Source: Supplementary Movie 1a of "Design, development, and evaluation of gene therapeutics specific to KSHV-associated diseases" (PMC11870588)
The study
The authors build an AAV8 vector in which two KSHV terminal repeats and a viral lytic promoter (OriP) drive an engineered thymidine kinase (TK), an enzyme that converts the prodrug ganciclovir (GCV) into a toxic form. They test it in KSHV-infected and uninfected human cells, with or without drugs known to reactivate KSHV (OTX015, SAHA).

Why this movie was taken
It belongs to a set of four (mock, GCV, GCV + OTX015, GCV + SAHA) following the growth of iSLK/KSHV cells transduced with AAV8-TR2-OriP-TK. By file order this should be the mock treatment (no GCV), but no label in the frames confirms it. Single panel, Incucyte: grey is the transmitted-light image; green is most likely GFP/EGFP carried by the KSHV genome, marking infected cells (the caption does not define it). One image every 3 h, printed clock 0 to 3 d 18 h. Field 0.93 x 0.69 mm; scale bar 400 µm.

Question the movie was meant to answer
How do the number, appearance and green signal of these cells change over about four days under this treatment?

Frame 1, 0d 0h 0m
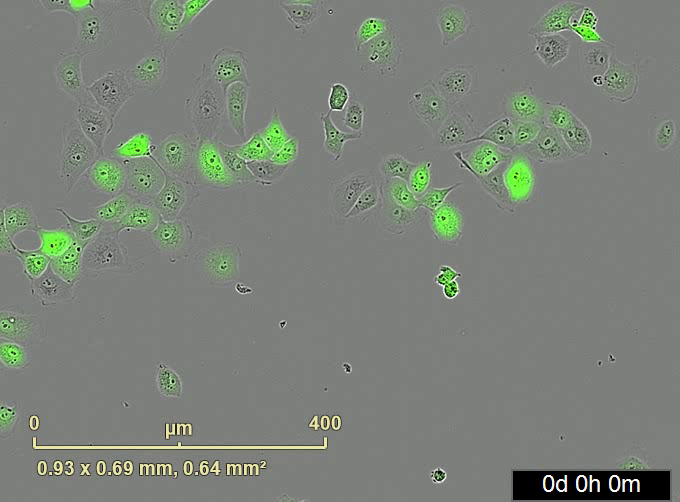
These are iSLK cells, an adherent epithelial line of renal carcinoma origin, carrying KSHV. In latent infection the viral genome persists as nuclear episomes, and the viral protein LANA binds their terminal repeats, tethers them to host chromosomes and supports their replication, so daughter cells inherit the virus. The AAV vector borrows this dependence: its two terminal repeats and OriP promoter should favour TK expression where KSHV proteins are present. TK phosphorylates ganciclovir, cellular kinases complete the triphosphate, and that product blocks DNA synthesis. If this is the mock arm, no prodrug is present and TK alone should do little harm, so the movie tests whether transduced, infected cells simply keep growing.

At the start the culture is sparse and mostly healthy. Cells sit in loose islands with open substrate around them, spread flat with thin margins and prominent nucleoli, and some extend processes to neighbours. A few compact, refractile cells could be dividing, poorly attached or dying; one frame cannot say. The presumed viral GFP varies from barely detectable to very bright even between touching cells, probably reflecting differences in episome number, reporter expression and cell thickness. Dim cells are therefore not necessarily virus-free, and GFP reports neither TK nor, by itself, lytic reactivation.

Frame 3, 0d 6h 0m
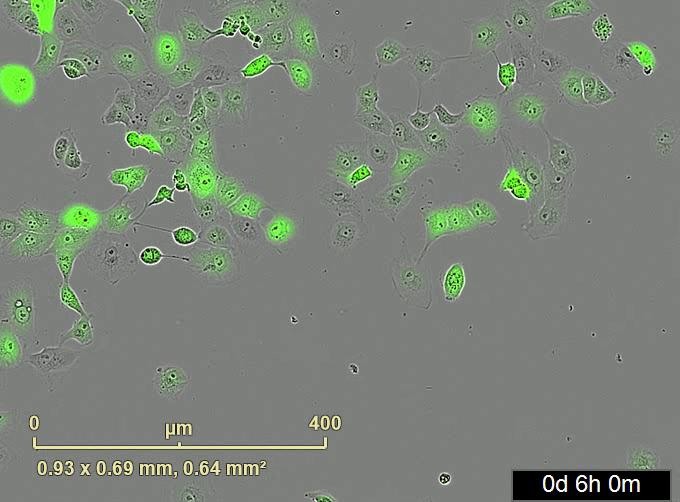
The culture is actively migrating and has begun to divide, as expected if ganciclovir is absent, though six hours is too short to confirm that: chain termination by TK-activated drug shows only as cells pass through S phase. Islands rearrange and the upper part of the field fills. Part of this gain is immigration, including a very bright cell that probably crawled in from the edge, so more signal here does not mean the virus switched on. One isolated spread cell at 3 h is replaced at the same site by two closely apposed cells at 6 h, most likely daughters.

Several cells are now compact and refractile, two of them tethered by long thin processes. These are probably retraction fibres or tails left as cells round for mitosis or pull away; stress is possible. A beaded, refractile cluster near the upper edge may be dying. The lobed, bright cells below the right-hand island give way to one smoother, elongated cell, so compact shape alone did not predict death there.

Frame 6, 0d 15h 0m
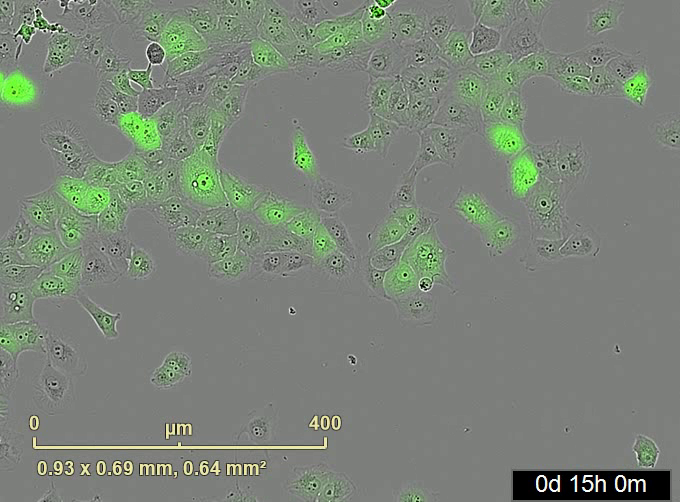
The cells are dividing and knitting their islands into continuous epithelial sheets, while the sparse lower region remains mostly open. The clearest division is the lone cell low in the field: flat at 6 h, it is round at 9 h with what looks like a metaphase plate, then forms a doublet that is still together at 15 h. Two compact, very bright pairs from 6 h flatten into bright neighbours, probably sisters that shared GFP and, if LANA tethering worked, viral episomes.

Beaded, refractile clusters come and go within 3 h, with flat cells afterwards at or near their sites. Some may be cells blebbing as they exit mitosis and respread, so my earlier suggestion of death at the upper edge is now weaker, although detachment and migration could look alike. The bright spindle-shaped cell apparently spreads and dims between 12 and 15 h, probably because it thins rather than losing virus. This growth fits mock treatment, but does not exclude a delayed ganciclovir effect.

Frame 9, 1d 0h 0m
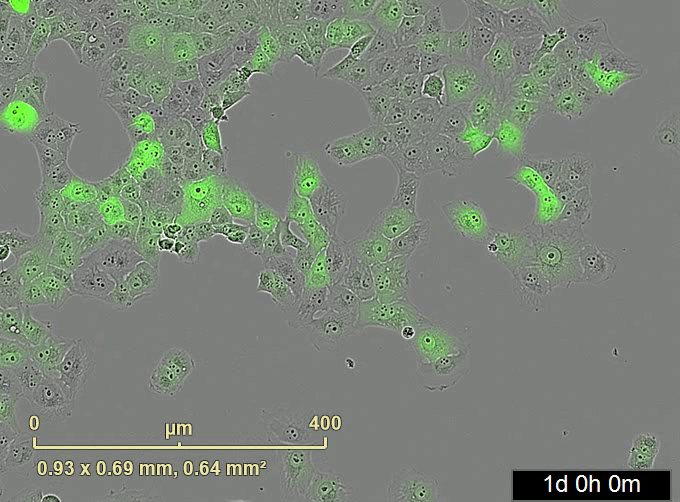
The sheet is filling in by division and migration together: cells in the upper field pack closer and look smaller, and bridges of cells now link the left and central islands. The clearest division is in one of the very bright pairs: a cell flat at 18 h is round with a metaphase plate at 21 h, and respread bright cells occupy the site at 24 h. S phase and G2 typically take around 10 h, so this cell probably replicated its DNA during the recording, which supports mock treatment without proving it. If that pair was newly born at 6 h, its cycle was unusually short, so my sister reading is less certain.

Most compact clusters flatten within 3 h, and new ones appear along sheet edges. A small round body beside the central island never respreads and is probably a dead cell. One large, bright cell with a big nucleus does not divide, perhaps because it is polyploid or arrested. GFP remains patchy, with no culture-wide rise.

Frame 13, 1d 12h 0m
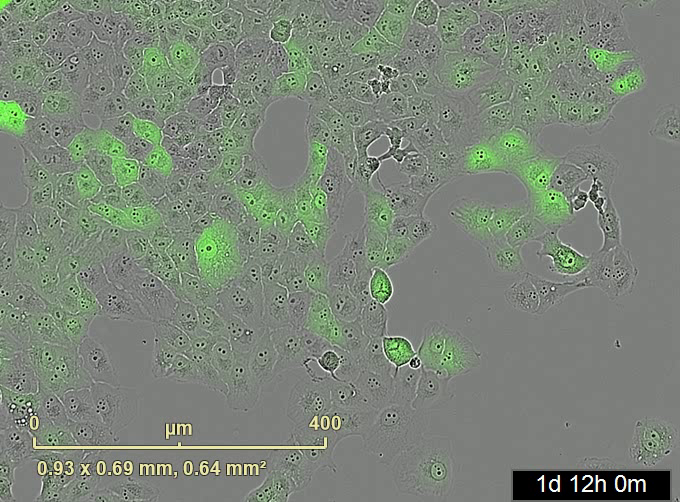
The infected cells are still cycling and are joining separate islands into one sheet. The bay between the left-hand islands nearly closes, the central gap narrows, and the sheet's lower margin advances into open substrate, probably through division, crawling and spreading together. The isolated doublet born from the 9 h metaphase divides again: at 1d 6h one of its cells is round with a clear plate beside smaller bodies that are probably its sister's new daughters, and four closely grouped nuclei lie there at 1d 9h as the sheet arrives. Metaphase to metaphase takes about 21 h, close to the 24 h division time reported for iSLK-BAC16 cells (PMC12152104), so this cell very probably completed a whole S phase while recorded. That argues against effective ganciclovir killing more directly than any single mitosis. Another cell at the left, round with a metaphase plate at 1d 9h, is replaced by flat cells by 1d 12h, and two rounded, GFP-positive cells at the advancing margin look mitotic.

The very bright left-hand group becomes more numerous, separate and moderately bright cells, probably as GFP is shared at division and cells spread. The huge bright cell there stays single with one large nucleus, consistent with arrest or polyploidy. The small refractile body beside the central island has still not respread, supporting death.

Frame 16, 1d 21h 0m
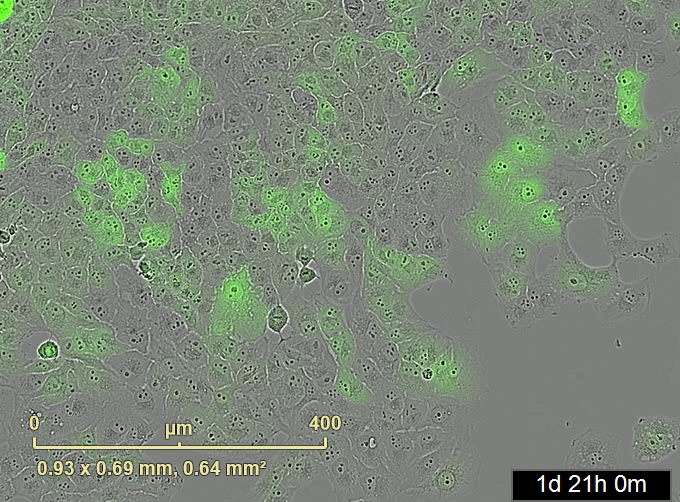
The infected sheet is closing its remaining internal gaps while cells within it keep dividing. The central hole is sealed by 1d 18h; a second, narrower gap beside it shrinks to a slit at that time and is sealed by 1d 21h, when the central and right-hand islands also meet, probably through crawling and spreading aided by new cells.

In the bright left-hand group, one flat cell becomes a compact, joined pair at 1d 15h and two flat GFP-positive neighbours by 1d 18h, most likely sisters completing cytokinesis. Rounded cells with metaphase plates appear near the giant cell at 1d 15h and again at 1d 21h, so crowding has not yet stopped the cycle, nor is there drug-like killing. The giant cell still does not divide.

The compact GFP-positive cell in the right-hand island becomes star-shaped, then flattens and dims without visibly dividing, so rounding here can also mean retraction before respreading. The very bright cell at the left edge crawls almost out of view; that local GFP loss is not viral silencing. The presumed dead body persists, now over bright cells.

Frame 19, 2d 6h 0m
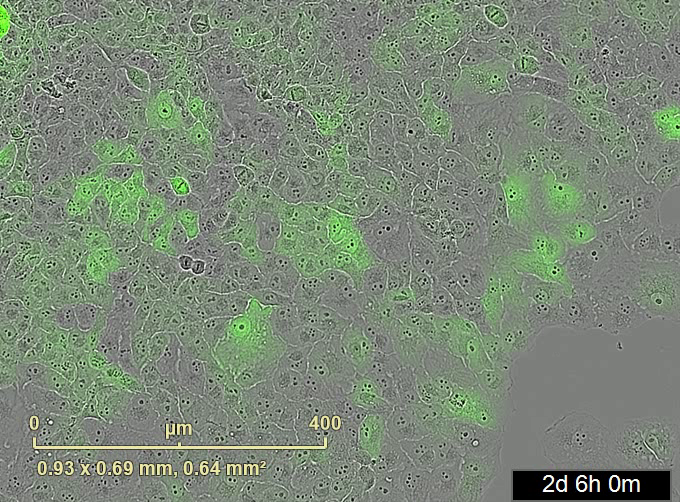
The infected sheet is sealing its last gaps: the notch between the central and right-hand islands fills, and a hole within the right-hand island closes by 2d 6h, leaving one continuous front on the remaining open substrate. Crawling clearly contributes, because a large GFP-positive cell beside that hole shifts roughly 100 µm with its single big nucleus intact.

Proliferation continues. In the bright right-hand group, a middle cell is replaced by two close neighbours by 2d 0h, which then move apart, so five bright cells become six, probably sisters sharing GFP. Metaphase plates are visible at 2d 6h, one in a bright cell of the left-hand group, and a refractile doublet looks like late cytokinesis. Crowding has therefore not stopped cycling, and the giant cell's failure to divide looks cell-specific.

A fragmented cluster in the upper left persists from 2d 3h to 2d 6h, unlike most earlier ones, so it is probably an apoptotic cell. Such isolated loss is not culture-wide ganciclovir killing. GFP stays patchy, giving no sign of widespread reactivation.

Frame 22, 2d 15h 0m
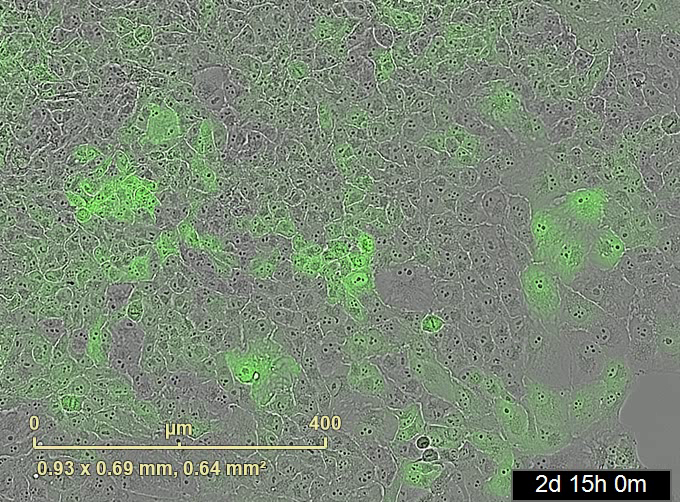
The infected sheet is flowing collectively into the last open substrate. Its front advances roughly 150 µm and merges with the separate cells low on the right, leaving only a small wedge bare. Cells near the front travel furthest: the large, GFP-dim cell with prominent nucleoli and the giant bright cell each move roughly 50-70 µm toward the gap, while the left-hand bright group hardly moves. Neighbours probably pull on one another through cell junctions, with division behind adding cells.

Two cells with clear plates at 2d 9h, one GFP-dim and one GFP-positive, give way to flat cells by 2d 12h, and new metaphases appear at 2d 15h. The left-hand group becomes a tight, slightly brighter patch, probably because crowded cells are thicker rather than reactivating. One large upper-left cell, flat with a single big nucleus at 2d 6h, rounds and brightens at 2d 9h and respreads by 2d 12h as one large, smooth cell. By 2d 15h its nucleoli lie in two groups at opposite ends, with no boundary visible between them. It probably entered mitosis but failed to cleave, leaving one binucleate cell; I see no plate, so two closely joined daughters remain possible.

The fragmented upper-left cluster has left its site by 2d 9h, so my apoptosis reading remains plausible but unproven. The giant cell is still undivided.

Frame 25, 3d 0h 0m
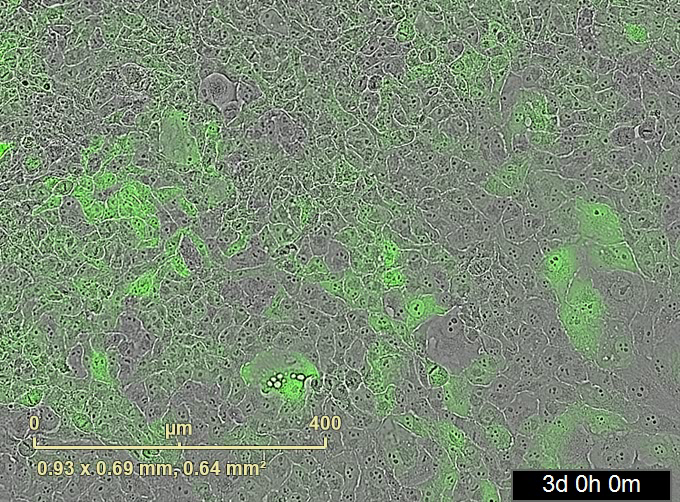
The infected culture is now a continuous sheet: cells cover the last bare wedge by 3d 0h. Flow continues as it closes, carrying the large, GFP-dim cell with prominent nucleoli roughly 90 µm toward the former gap. Division persists too: the bright metaphase cell below it is gone by 2d 18h, and another GFP-positive cell has a plate at 3d 0h, so confluence has not stopped the cycle.

The giant bright cell contracts at 2d 18h, shows small refractile vesicles at 2d 21h, then holds a cluster of large ones. Probably it is stressed, swelling endosomes or ER into vacuoles; lipid droplets or engulfed debris are alternatives. One such cell does not show lytic reactivation or ganciclovir toxicity.

Beside the right-hand bright group, a cell retracts and looks fragmented at 2d 21h; a cell occupies its site by 3d 0h, so death and respreading remain indistinguishable. The tight left-hand patch loosens as its cells spread apart, while its GFP falls only about 4%, too little to say whether thickness or dilution by division set its brightness.

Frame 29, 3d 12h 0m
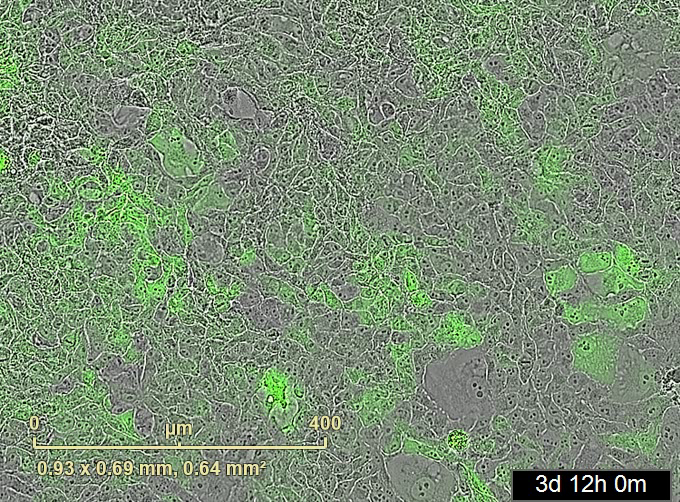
The infected sheet has shifted from covering substrate to compacting, because it still divides with nowhere to spread. The large, GFP-dim cell drifts roughly 60 µm in 12 h, slower than the 90 µm in 9 h before closure, as expected once free space no longer draws the sheet forward. Cells pack smaller, and the rough, high-contrast patch at the upper left may be starting to pile up, as carcinoma lines often do.

Division continues: the bright cell above the large dim one rounds by 3d 9h with a clear plate and is flat again by 3d 12h. The right-hand bright group breaks into more, smaller and partly brighter cells, probably through division and crowding.

A GFP-positive cell, round and refractile at 3d 9h, turns granular by 3d 12h without respreading, so it is probably dying and perhaps being squeezed out. The giant cell shrinks and brightens while most of its vesicles vanish; recovery and degeneration both remain possible. Losses stay isolated, unlike widespread ganciclovir killing.

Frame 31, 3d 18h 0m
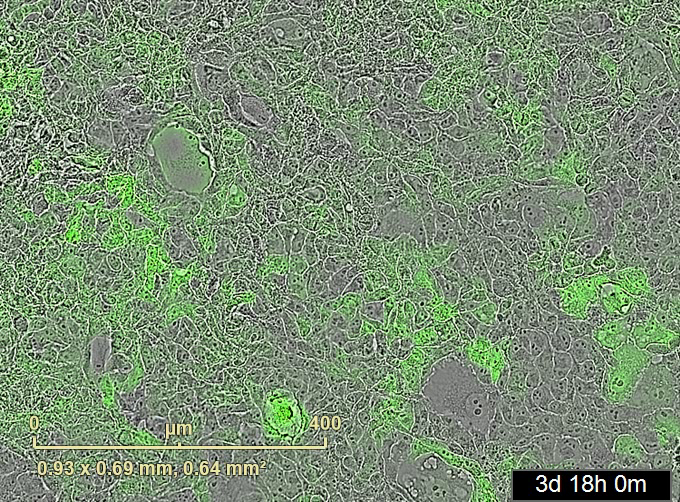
The infected culture ends as a crowded, intact sheet that is still dividing even though it has nowhere left to advance. The body of the large, GFP-dim cell hardly moves although its nucleus shifts roughly 20-30 µm, while the right-hand bright group still drifts and rearranges. Division is now hard to see because crowded cells round up less: at 3d 15h several metaphase plates lie close together within the sheet near the centre of the field, and at 3d 18h plates persist there while a small rounded doublet toward the right looks like late cytokinesis. Contact has therefore not arrested these cells, as expected of a carcinoma line without an active DNA-synthesis poison.

The granular GFP-positive cell is gone by 3d 15h, with intact cells across its site, supporting death and extrusion.

The large upper-left cell that rounded at 2d 9h swells into a smooth oval by 3d 15h and reaches roughly 75 by 95 µm, with two separate sets of nucleoli pushed to its rim, so it is probably binucleate. A huge vacuole or osmotic swelling is likely; fluid trapped beneath a dome is another possibility. A large cell at the lower edge also gains vesicles, so vacuolation is not peculiar to the giant cell, which has become a compact, ringed body, probably degenerating or part of a cell-in-cell structure.

GFP stays patchy, without culture-wide reactivation or loss. Sustained growth with isolated casualties fits mock treatment.

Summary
ISLK cells are renal carcinoma epithelial cells. In latency, LANA tethers KSHV episomes to host chromosomes, so dividing cells can pass on both virus and presumed viral GFP. The AAV's TK should kill only with ganciclovir, mainly as cells replicate DNA.

At 0 h the cells formed sparse, spread islands. They crawled, divided and linked up through 1d 0h; some cells rounded with metaphase plates and were replaced by flat cells, and others entered from outside the field. One isolated cell could be followed through two divisions about 21 h apart, close to the 24 h reported for iSLK-BAC16 cells (PMC12152104). Internal gaps closed around 1d 18h to 2d 6h, and the sheet then flowed into the last open substrate, covering it by 3d 0h. Mitosis continued after confluence to the end at 3d 18h, while movement slowed modestly and cells packed smaller, especially in the upper left. GFP stayed a mosaic, with bright groups enlarging and rearranging as cells divided and spread. Only isolated cells vacuolated, swelled or probably died. This is sustained growth without drug-like killing.

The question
The movie answers clearly for growth and appearance, and comparison with its three companion movies strengthens the treatment reading. By eye, cell number rises from about 70 (0 h) to several hundred (3d 0h), several-fold, as expected from a roughly one-day cycle, although immigration contributes. Bare substrate falls from about 65% of the field to none. Cells change from broad and flat to small and packed, with isolated large or vacuolated exceptions.

GFP-positive area grows with the culture. Mean GFP over cells dips as they spread, then recovers to its starting level as they crowd, with no culture-wide switch-on or loss. In iSLK-BAC16 cells GFP is constitutive (PMC12152104); if that is the line used here, it does not report lytic reactivation, and it never measures TK.

Of the four movies only this one becomes confluent. The others end with roughly 57%, 25% and 11% of the field covered, with rounded refractile bodies accumulating and, in the second movie, survivors becoming large and flat. Together this strongly favours mock treatment. The arms are inferred from file order, the other fields started sparser, and no arm shows OTX015 or SAHA without ganciclovir, so how much of the loss is TK-dependent remains open.

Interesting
First, a giant GFP-positive cell kept one large nucleus without visibly dividing, gained vesicles by 3d 0h and ended as a compact, ringed body. It may be a polyploid or senescent cell that degenerated, or a cell-in-cell structure. I am confident it did not visibly divide, unsure of its fate. DNA-content, senescence, lysosome and membrane stains, with ORF45 or K8.1 for lytic infection, would help.

Second, neighbouring cells differ greatly in GFP, and bright cells form patches that may be clonal. Episome number, promoter silencing or unequal inheritance could explain this; the mosaic is clear, its cause is not. If it reflects episome number, TK expression might vary too. Lineage tracking with LANA-dot counts, viral DNA FISH and TK staining would test this.

Third, one large upper-left cell rounds at 2d 9h, respreads as a single body with two separate groups of nucleoli, and after confluence swells into a smooth oval roughly 75 by 95 µm. Failed cytokinesis followed by a giant vacuole is plausible; a fluid-filled epithelial dome is less certain. A nuclear dye would test binucleation, and confocal z-stacks with membrane dye, plus ouabain to block ion transport, could distinguish the swelling mechanisms.

